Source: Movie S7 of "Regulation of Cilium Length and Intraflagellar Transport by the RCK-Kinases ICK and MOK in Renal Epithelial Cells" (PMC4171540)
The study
The authors work with mouse renal epithelial cells (IMCD-3, inner medullary collecting duct). They ask what two related kinases, ICK and MOK, do in primary cilia, and film fluorescently tagged proteins in living cilia, including components of intraflagellar transport (IFT), the microtubule-based system that carries protein complexes along the cilium.

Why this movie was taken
It belongs to a set of live recordings of tagged kinases, made alongside recordings of tagged IFT proteins. It shows one cilium of an IMCD-3 cell from a clonal line stably expressing MOK fused to GFP. The single greyscale channel is GFP-MOK fluorescence. It was acquired on a spinning-disc microscope with a 100x oil objective. The printed clock runs from 0.000 to 38.418 s over 115 frames, about 0.34 s per frame; playback is 20 frames per second. Scale bar 1 µm. The base and tip of the cilium are not labelled in the frames.

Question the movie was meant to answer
How does GFP-MOK signal behave over time within the cilium; does it move or stay in place, and if it moves, in which direction and how fast?

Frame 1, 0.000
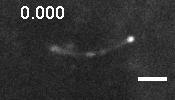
The primary cilium of this kidney collecting-duct cell is a thin membrane-covered antenna built on a microtubule axoneme. It makes no protein of its own, so the cell supplies and clears it by intraflagellar transport: in other cilia, kinesin-2 carries IFT trains and their cargo from base to tip, and dynein-2 brings them back. MOK belongs to a kinase family whose relatives influence cilium length and IFT. The experiment asks whether GFP-MOK is held at fixed sites, diffuses freely, or travels along the axoneme as motor-driven cargo would.

At time zero, GFP-MOK is spread unevenly along roughly 3 µm of gently curved cilium. It is concentrated most strongly in a compact spot at one end, while the opposite end holds a dimmer, more diffuse patch. Between them, faint signal traces the shaft, with one distinct small cluster near the middle and a weaker one beside it, toward the bright end. The bright spot is probably a pool at the tip, where trains are known to unload and reassemble, and the diffuse patch probably lies near the base, but neither end is marked. The mid-shaft clusters could be IFT-associated particles in transit or kinase parked on the axoneme; a single frame cannot show movement.

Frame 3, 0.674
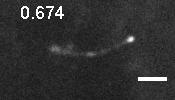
The brightest mid-shaft GFP-MOK cluster stays in place over this 0.67 s, shifting by no more than a few hundredths of a micrometre. IFT trains in mammalian cilia typically run at a few tenths of a micrometre per second, so one in steady transit should have moved roughly 0.2 µm or more. This cluster is therefore more likely paused or tethered to the axoneme for now, although two frame intervals cannot exclude a brief stop. Its weaker neighbour is slightly dimmer and more drawn out, too small a change to call movement.

The large pool at the bright end also holds its position, as expected of kinase retained there. Its edge extends slightly along the shaft in the latest frame, which could be a particle arriving or leaving, or just fluctuation. At the opposite end, the diffuse signal and a faint patch beside the shaft flicker without clear travel; that off-axis patch may be cytoplasmic GFP-MOK near the base.

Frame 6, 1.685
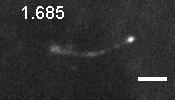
The mid-shaft GFP-MOK cluster is loosening without leaving. Over this second its peak stays at the same place on the axoneme, now for about 1.7 s in all, but it dims and draws out over successive frames until it joins its weaker neighbour in a band roughly 0.6 µm long. Continued residence favours a paused or tethered population over a train in steady transit. The spreading could mean that some kinase is detaching and moving a short way along the shaft, or that the neighbour is closing in; no separate particle can be followed well enough to give a direction or speed.

The bright terminal pool holds its place, and its short extension along the shaft has shrunk back. A faint patch now shows on the shaft about 0.5 µm away, but weak signal was already near there, so this is not clear evidence of a departing particle. At the opposite end, the diffuse pool persists while the off-axis patch fades slightly.

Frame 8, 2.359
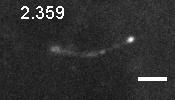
GFP-MOK in the mid-shaft now appears redistributed toward the bright terminal pool. The cluster that had dominated since the start dims further at its old site, while the weaker neighbour, about 0.4 µm nearer the bright end, becomes a compact spot and is now the brighter of the two. This could be kinase carried a short way along the axoneme; if the bright end is the tip, that would be anterograde. However, the neighbour was already distinct at 2.022 s and barely shifts afterward, so the frames show a change in balance between two sites rather than a particle crossing the gap. Independent binding and release, or exchange by diffusion, would look the same, and no speed can be assigned yet.

The terminal pool stays fixed and bright, supporting retention there. The faint patch near it has faded into the shaft signal without travelling, so it gives no evidence of departure. The diffuse pool at the opposite end also persists.

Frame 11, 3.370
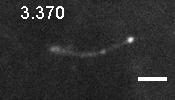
GFP-MOK is now held at the site nearer the bright end. The compact spot that became dominant by 2.359 s stays within a few hundredths of a micrometre over the next second, although a train moving at a few tenths of a micrometre per second would have covered roughly 0.3 µm. The kinase there is therefore probably paused or bound to the axoneme, which weakens the idea that the earlier shift in balance was the start of a sustained run toward that end.

At the older site, GFP-MOK remains as a low, uneven band without a dominant peak. Dispersal by unbinding and local diffusion would fit, but so would several unresolved particles moving both ways. Faint signal on the shaft leading to the terminal pool is slightly more continuous, without a particle that can be followed into or out of it. Both terminal pools persist in place, so retention is still the clearest behaviour, and no direction or speed can be assigned.

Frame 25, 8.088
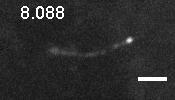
GFP-MOK is passing through a few preferred sites along the axoneme, mostly brightening and fading at each. From the start, a wave of signal moves stepwise toward the bright pool: the mid-shaft site, then the bend about 1 µm from the pool at about 3 s, then the shaft about 0.65 µm away at 4.4-5 s, an average of about 0.2 µm/s. That pace suits IFT with pauses and would be anterograde if the bright end is the tip, although sites exchanging kinase in sequence could look similar. A fainter wave spreads back from mid-shaft toward the opposite end, a weaker sign of return traffic.

The bend loses prominence while the older mid-shaft site regains a small peak from about 6.4 s, fading by 8 s. The clearest cluster at 8.088 s lies about 0.5 µm from the pool. Weak kinase was already there at 0 s, and the site brightens in place after about 7.5 s, when the bend is dim, so its source is unclear: kinase already paused there, or some leaving the pool.

The bright pool persists and shifts by about 0.05 µm, probably cilium drift. The opposite pool dims; bleaching, defocus or loss of kinase could each explain this.

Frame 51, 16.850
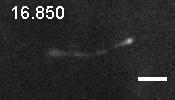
GFP-MOK refills the bend, then spreads out of the compact terminal pool. The bend site, about 1 µm from that pool, brightens again by 10-12 s while the clusters on both sides of it, at mid-shaft and near the pool, fade. It could therefore be fed from either side. As the bend dims, weak peaks appear successively farther back, near mid-shaft at 12-13.5 s and about 1.8 µm from the pool by 14-17 s. This sequence covers the distance at about 0.2 µm/s and would be retrograde if the bright end is the tip, but each peak is faint and local exchange remains possible.

The pool is still tight at 13.5-14.2 s. By 16.850 s its peak is about a fifth dimmer and a tapering tail runs roughly 0.5 µm along the adjoining shaft. Kinase loosening from the pool would fit; kinase stalling on arrival, or a slight tilt of the cilium, could also contribute. The tail lasts about 2 s, and the shaft just beyond it is almost empty, so nothing shows tail kinase leaving along the axoneme.

The opposite pool brightens between about 10 and 14 s, then fades; a focus change or fresh kinase could each do this.

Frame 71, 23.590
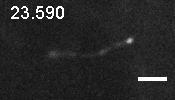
GFP-MOK is now travelling along the axoneme toward the bright pool. A faint patch, recognisable about 2 µm from the pool at roughly 20 s, moves along the mid-shaft and merges with the cluster at the bend, about 1 µm from the pool, by about 23 s. Its speed is about 0.3 µm/s. Steady one-way movement over this distance is what an IFT train carrying kinase would do, and diffusion would not be expected to keep such a direction. It is anterograde if the bright end is the tip. The shaft behind the patch darkens as it passes, consistent with departure rather than bleaching alone.

The bend already held a fixed cluster, which brightens by about a third as the patch joins it. Paused or axoneme-bound kinase and moving kinase therefore share this stretch. By 23.590 s signal reaches from the bend toward the pool, so the run may be continuing past it.

The tail at 16.850 s has thinned by about 20 s without a particle seen leaving along it. The terminal pool stays compact and the opposite pool persists as a diffuse haze, with bleaching probably contributing to its dimming.

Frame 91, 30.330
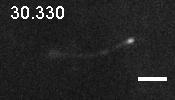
GFP-MOK completes its run to the bright end. Signal moves off the bend, fills the adjoining shaft at 24-25 s and merges with the edge of the terminal pool by about 26 s, at the same speed of about 0.3 µm/s as on the mid-shaft. The shaft behind it is left nearly dark, and the pool is slightly brighter at about 26 s despite general bleaching. This fits IFT delivering kinase to a retaining site, although so small a rise in the pool is weak evidence of unloading.

Not all kinase at the bend leaves. A weak cluster remains there, is faintest at about 27.5 s and partly recovers by 29-30 s without shifting more than about 0.1 µm. Residual binding or newly arriving kinase could each account for it.

A tail of about 0.5 µm becomes clearer beside the pool from about 28.3 s. It is fainter than the shaft signal during the run, and local exchange or a slight tilt would explain it equally well.

By 30.330 s the opposite pool has become a faint haze and the mid-shaft is weak. They have lost proportionally more signal than the bright pool, so defocus or real loss of kinase probably adds to bleaching there.

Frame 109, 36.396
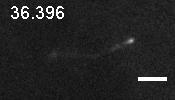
GFP-MOK has shifted from the bend toward the terminal pool, far more slowly than in the earlier run. The brightest part of this stretch lies about 0.95 µm from the pool at 30.3 s, about 0.75 µm away by 33 s and about 0.5-0.6 µm away by 35.7-36.4 s, when the bend is nearly dark. The average is only about 0.06 µm/s. Kinase moving with long pauses, or stepping between binding sites, would fit and would be anterograde if the pool is at the tip. Because the signal is a broad, uneven band rather than a compact particle, loss at the bend together with rebinding nearer the pool could produce the same shift.

By 36.396 s kinase occupies the last 0.7 µm or so of axoneme beside the pool, with a patch near the site that was bright at 8.088 s. Reuse of this position again suggests a preferred place to pause or bind, though a local curve in the cilium could also concentrate signal there.

The terminal pool remains the most stable population, and the opposite pool persists as a weak haze.

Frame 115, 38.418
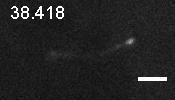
GFP-MOK gathers into a compact patch about 0.5 µm from the bright pool. Over most of these last 2 s the patch sharpens almost in place while the shoulder behind it weakens, so kinase is probably pausing at this site or collecting there from the adjoining shaft. Only in the last frame does the patch dim, too late to tell departure from fluctuation. Faint signal still reaches back toward the bend. The pool stays in place, slightly dimmer. At the opposite end, the broad pool persists with faint signal along the adjoining shaft, so loss of kinase there is incomplete and defocus probably explained part of the earlier dimming.

Across the recording, MOK behaves as two overlapping populations. Most is held for about 38 s at one end, probably the tip, or lingers at a few shaft sites. A smaller fraction travels: one clear run covered more than 1 µm to the pool between about 20 and 26 s at about 0.3 µm/s, an earlier stepwise movement went the same way, and return movement is only hinted at. In Tetrahymena, the related kinase LF4A is likewise mostly immobile in cilia, with a few particles moving at IFT speed (PMC6682161).

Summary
The collecting-duct cell must import kinase into its cilium, where IFT motors, diffusion and binding can all distribute it. GFP-MOK is concentrated at one end, probably the tip, from 0 to 38.4 s. This pool dims and sometimes extends along the adjoining shaft, clearly at 16.8 s and weakly at 28-30 s.

Along the shaft, kinase lingers at a few preferred sites, about 0.5, 1.0 and 1.5 µm from the pool, and also moves between them. A first wave passes stepwise from mid-shaft toward the pool over 0-5.5 s. The clearest event is a run from about 2 µm away to the pool between about 20 and 26 s, leaving darkened shaft behind it. From 30 to 36 s signal shifts slowly from the bend toward the pool.

The opposite, probably basal, pool becomes a weak haze. Bleaching and defocus probably contribute, so dimming cannot be equated with export.

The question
It does both. GFP-MOK has a persistent terminal pool (0.000 to 38.418 s) and lingering shaft clusters, and some of it moves. The run at about 20-26 s goes toward the bright pool at about 0.3 µm/s, anterograde if that end is the tip. The first wave goes the same way at about 0.2 µm/s, with pauses. The shift at 30-36 s, about 0.06 µm/s, may be exchange rather than transport. Movement away from the pool is suggested at 1-9 s and 8-17 s, at about 0.15-0.2 µm/s, but the peaks are faint and I hold it with low confidence.

For comparison, motor-driven movement of a ciliary receptor toward the tip averaged about 0.4 µm/s in IMCD3 cilia (PMC3736543), and recordings of IFT20 and ICK in this series contain runs toward the brighter end at roughly 0.15-0.3 µm/s. The MOK run therefore fits IFT, but one run in one cilium does not give a typical speed or frequency.

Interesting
1. GFP-MOK is strongly enriched at the end toward which its clearest run travels. If this is the tip, IFT may deliver kinase to where trains are remodelled, in a position to influence cilium length. Enrichment and the run are certain; end identity and function are not. A basal-body marker, photobleaching recovery (FRAP) of the pool and a kinase-dead mutant would test this.

2. The moving patch joins a cluster already sitting at the bend, and the same few sites brighten repeatedly. MOK may pause or bind reversibly on the axoneme while passing trains add and remove kinase. In Tetrahymena, the related LF4A is mostly stationary in cilia and only occasionally moves with IFT (PMC6682161). Confidence is moderate for shared sites, low for mechanism. Two-colour imaging with an IFT protein and single-molecule tracking would separate these.

3. The terminal pool grows a tail of about 0.5 µm, most clearly at 16.8 s. This could be kinase exchanging between tip and shaft, or the cilium tilting. Confidence in exchange is low. Photoactivating MOK at the tip, with a second-colour membrane marker and focal stacks to detect tilt, would decide.

